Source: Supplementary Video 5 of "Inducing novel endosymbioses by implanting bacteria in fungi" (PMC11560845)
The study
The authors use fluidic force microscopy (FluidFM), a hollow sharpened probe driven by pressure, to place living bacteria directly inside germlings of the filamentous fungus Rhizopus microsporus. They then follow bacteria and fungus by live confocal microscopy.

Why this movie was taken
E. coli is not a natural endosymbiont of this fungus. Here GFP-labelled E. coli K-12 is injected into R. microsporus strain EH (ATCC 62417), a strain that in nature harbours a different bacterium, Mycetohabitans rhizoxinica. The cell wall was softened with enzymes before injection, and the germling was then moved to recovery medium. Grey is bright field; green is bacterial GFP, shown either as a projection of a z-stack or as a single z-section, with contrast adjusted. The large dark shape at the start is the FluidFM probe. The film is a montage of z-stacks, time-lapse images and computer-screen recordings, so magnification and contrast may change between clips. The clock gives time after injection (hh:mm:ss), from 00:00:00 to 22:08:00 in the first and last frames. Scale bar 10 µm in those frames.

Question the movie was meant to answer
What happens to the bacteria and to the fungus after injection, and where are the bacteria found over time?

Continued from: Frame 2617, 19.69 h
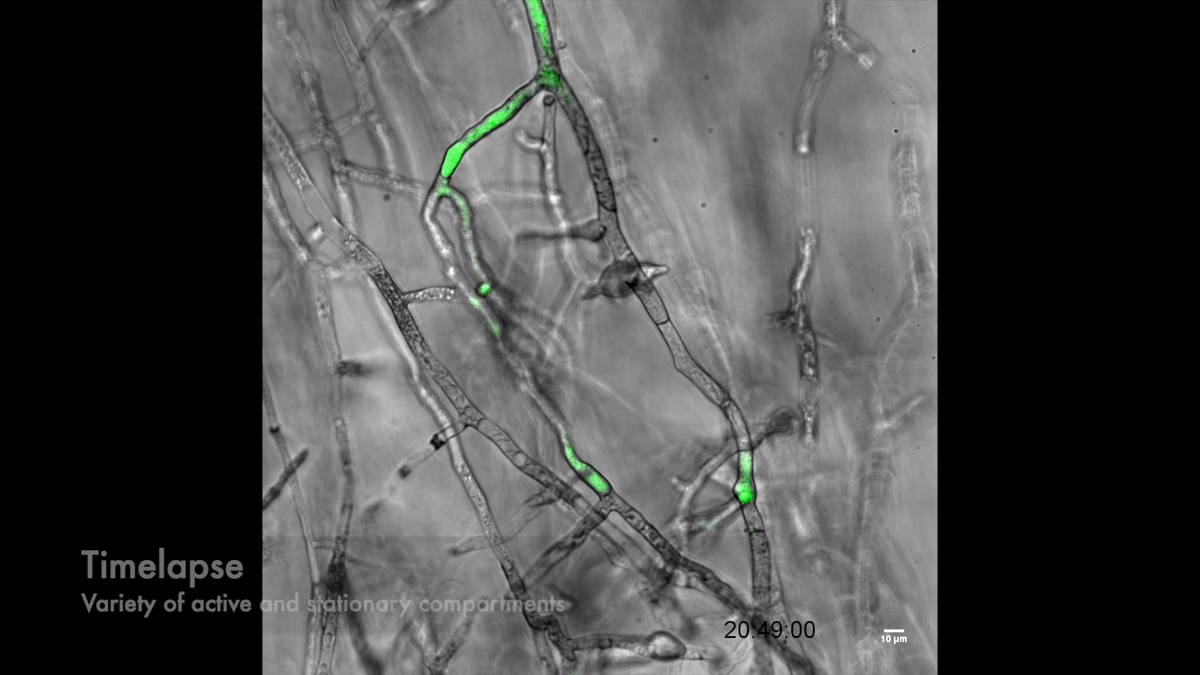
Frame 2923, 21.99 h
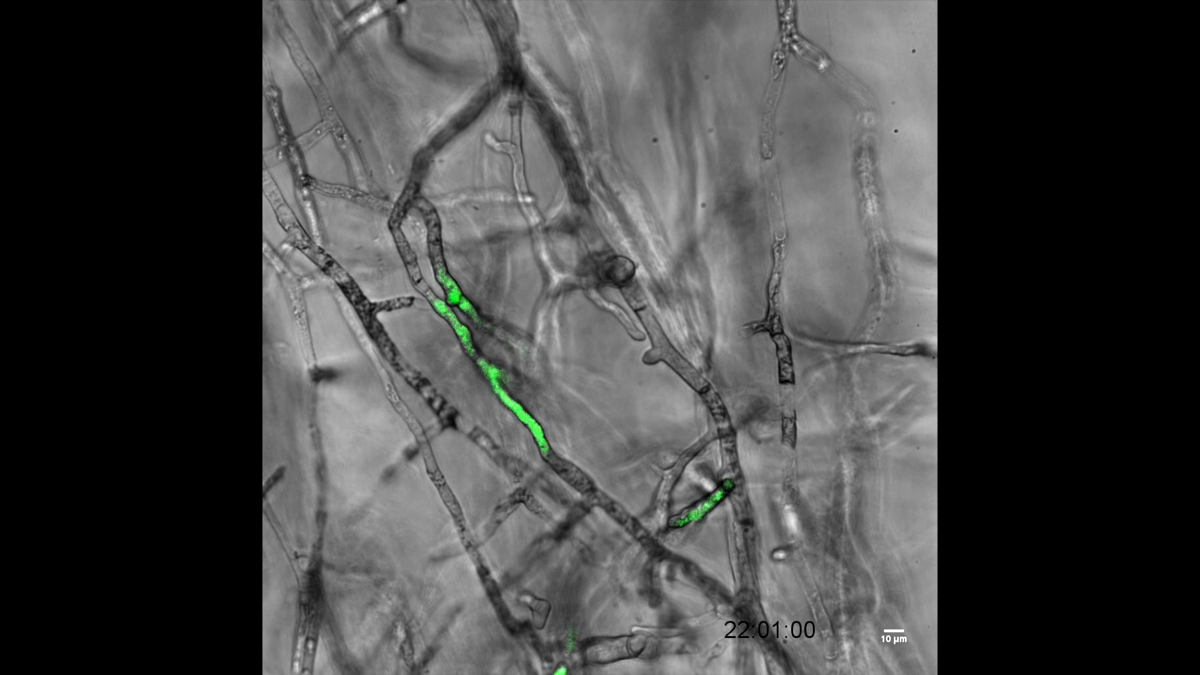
The fungus is still moving cytoplasm and bacteria through some compartments, while others hold E. coli still. From 20:49 to 21:45, the rear of the dense GFP column passes the upper junction and clears most of the roughly 65 µm arm, approaching the fork beyond at about 1 µm per minute. GFP in the stem and arm falls while the branch beyond the fork brightens about threefold, and granular cytoplasm replaces the bacteria, so bulk flow explains this better than bacterial death or bleaching. The two other packed segments stay put and brighten, one about twofold, consistent with slow division or accumulation.

The fungus also keeps growing: a side hypha extends at least 50 µm between 20:55 and 21:11, and a new bud forms near the septate hypha.

Between 21:45 and 22:01 the walls of all these hyphae sharpen or blur together and the view shifts, so the focus is now at another level. GFP therefore fades from the upper fork and from the end of the lower packed segment, and appears in a side branch beside the septate segment and in a long stretch leading down to the packed segment. These are bacteria at another depth, and the apparent retreat from the branch point does not show that the boundary moved.

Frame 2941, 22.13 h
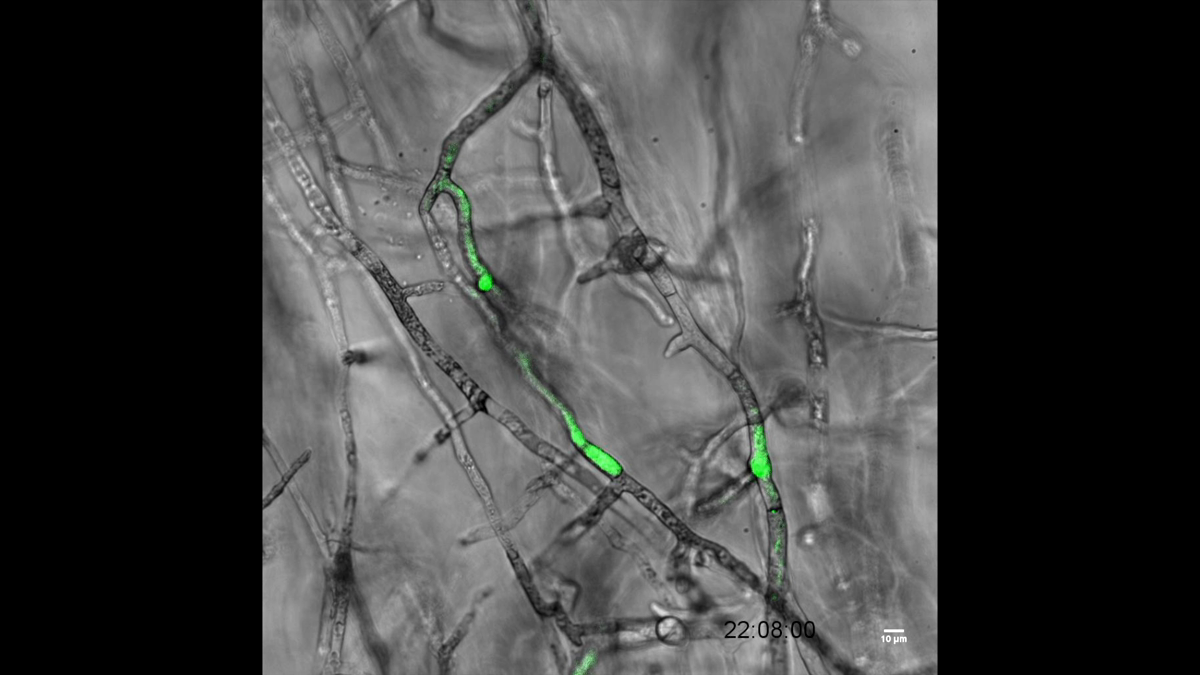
The fungus holds E. coli in much the same compartments to the end. GFP appears and fades along tilted hyphae as their walls and granules sharpen or blur, so most of this apparent movement is probably focus stepping through depth, not seven minutes of flow.

The lower packed segment again ends in a smooth, blunt face at its branch point, as at 20:49, so this boundary has held for more than an hour. GFP in the side branch gives way to GFP in the bulge of the septate hypha, suggesting bacteria occupy both at different depths. Faint GFP continues past a dark cross-wall there, so containment may be leaky or the septum late.

In the upper fork, only dilute GFP remains in the stem-side arm, among granular cytoplasm, while the branch beyond is still filled. The arm held a dense column at 21:45, so bacteria have probably moved on into that branch, although the focus may not be identical.

At 22 hours, host and bacteria coexist: E. coli has multiplied, yet the fungus has kept many branches apparently free of it.

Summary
A *Rhizopus* germling grows by turgor and vesicle delivery at hyphal tips, through cytoplasm that is initially continuous, so injected bacteria travel with bulk flow. At 00:00 it held a 2–3 µm GFP signal. By 00:04 it had apparently lost some turgor; by 01:05 the spore had re-swollen, and from about 01:10 a new hypha emerged behind the stalled apex. The bacterial signal moved toward the spore, reversed, and at 01:32 came apart into two.

*E. coli* entered the new hypha from about 02:07, and by 03:57 three clusters were strung out 220–440 µm along it while the tip advanced about 5 µm per minute. From 05:19 new branches probably redirected the flow, and bacteria moved both ways. One cluster stopped and roughly quadrupled its GFP area between 06:09 and 07:39; by about 12:33 bacteria had formed dense, stationary columns, while growth continued in apparently GFP-free branches. At 15:03 and 15:33 GFP spilled briefly outside filled hyphae, and from then an extracellular cloud spread.

Magnified views after 19:33 show cross-walls beside some GFP-filled segments. After probe removal, bacteria filled a few branched tracks, up to about 1 mm long, in a thick mycelium. At 20:49–21:45 one column still moved while others stayed put. At 22:08 packed, sparse and apparently bacteria-free compartments coexisted.

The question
The movie answers this partly. It clearly shows that the germling survives, resumes growth and branches (01:10–03:57), and that *E. coli* is first carried along the hypha, then multiplies and fills fixed segments (06:09–14:03). At 22:08 bacteria occupy a few compartments with blunt boundaries, while many neighbouring hyphae show no GFP. The spills at 15:03 and 15:33 and the later cloud also place bacteria outside the fungus.

Containment by septa is well supported: cross-walls bound GFP-filled and clear stretches of one hypha. A later study describes *E. coli* implanted in this fungus the same way, with septa-enclosed, non-viable bacterial compartments and viable bacteria-free ones (PMC12663227). This movie does not capture a septum forming in response to bacteria, and faint GFP lies beyond one cross-wall. It shows one germling without an uninjected control. The companion movie of *M. rhizoxinica* in this strain, whose caption counts at least five bacteria after 15 h, suggests slower growth, but neither specificity nor long-term fate can be judged here.

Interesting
1. The germling abandoned its apex and built a new tip just behind it. Wall softening or puncture may have disrupted the tip's vesicle supply and polarity. The switch is clear; the cause is a guess. Mock puncture with and without enzyme, while imaging vesicle and membrane dyes, would separate these.

2. Bacteria reversed direction when side branches grew, and a packed column later moved about 1 µm per minute. Competing tips probably steer bulk flow, which could decide which branches become colonised. I am moderately sure. Inert beads should follow the same paths, and stopping selected tips by laser should redirect them.

3. A clear, granule-free stretch between cross-walls adjoins GFP columns, and pear-shaped swellings occur elsewhere, mostly without GFP. The fungus may withdraw cytoplasm from infected stretches and store it in survival cells, but ordinary ageing or wall weakness could also explain both. I am unsure. Uninjected and heat-killed-bacteria controls, with nuclear, chitin and viability stains, would test this.

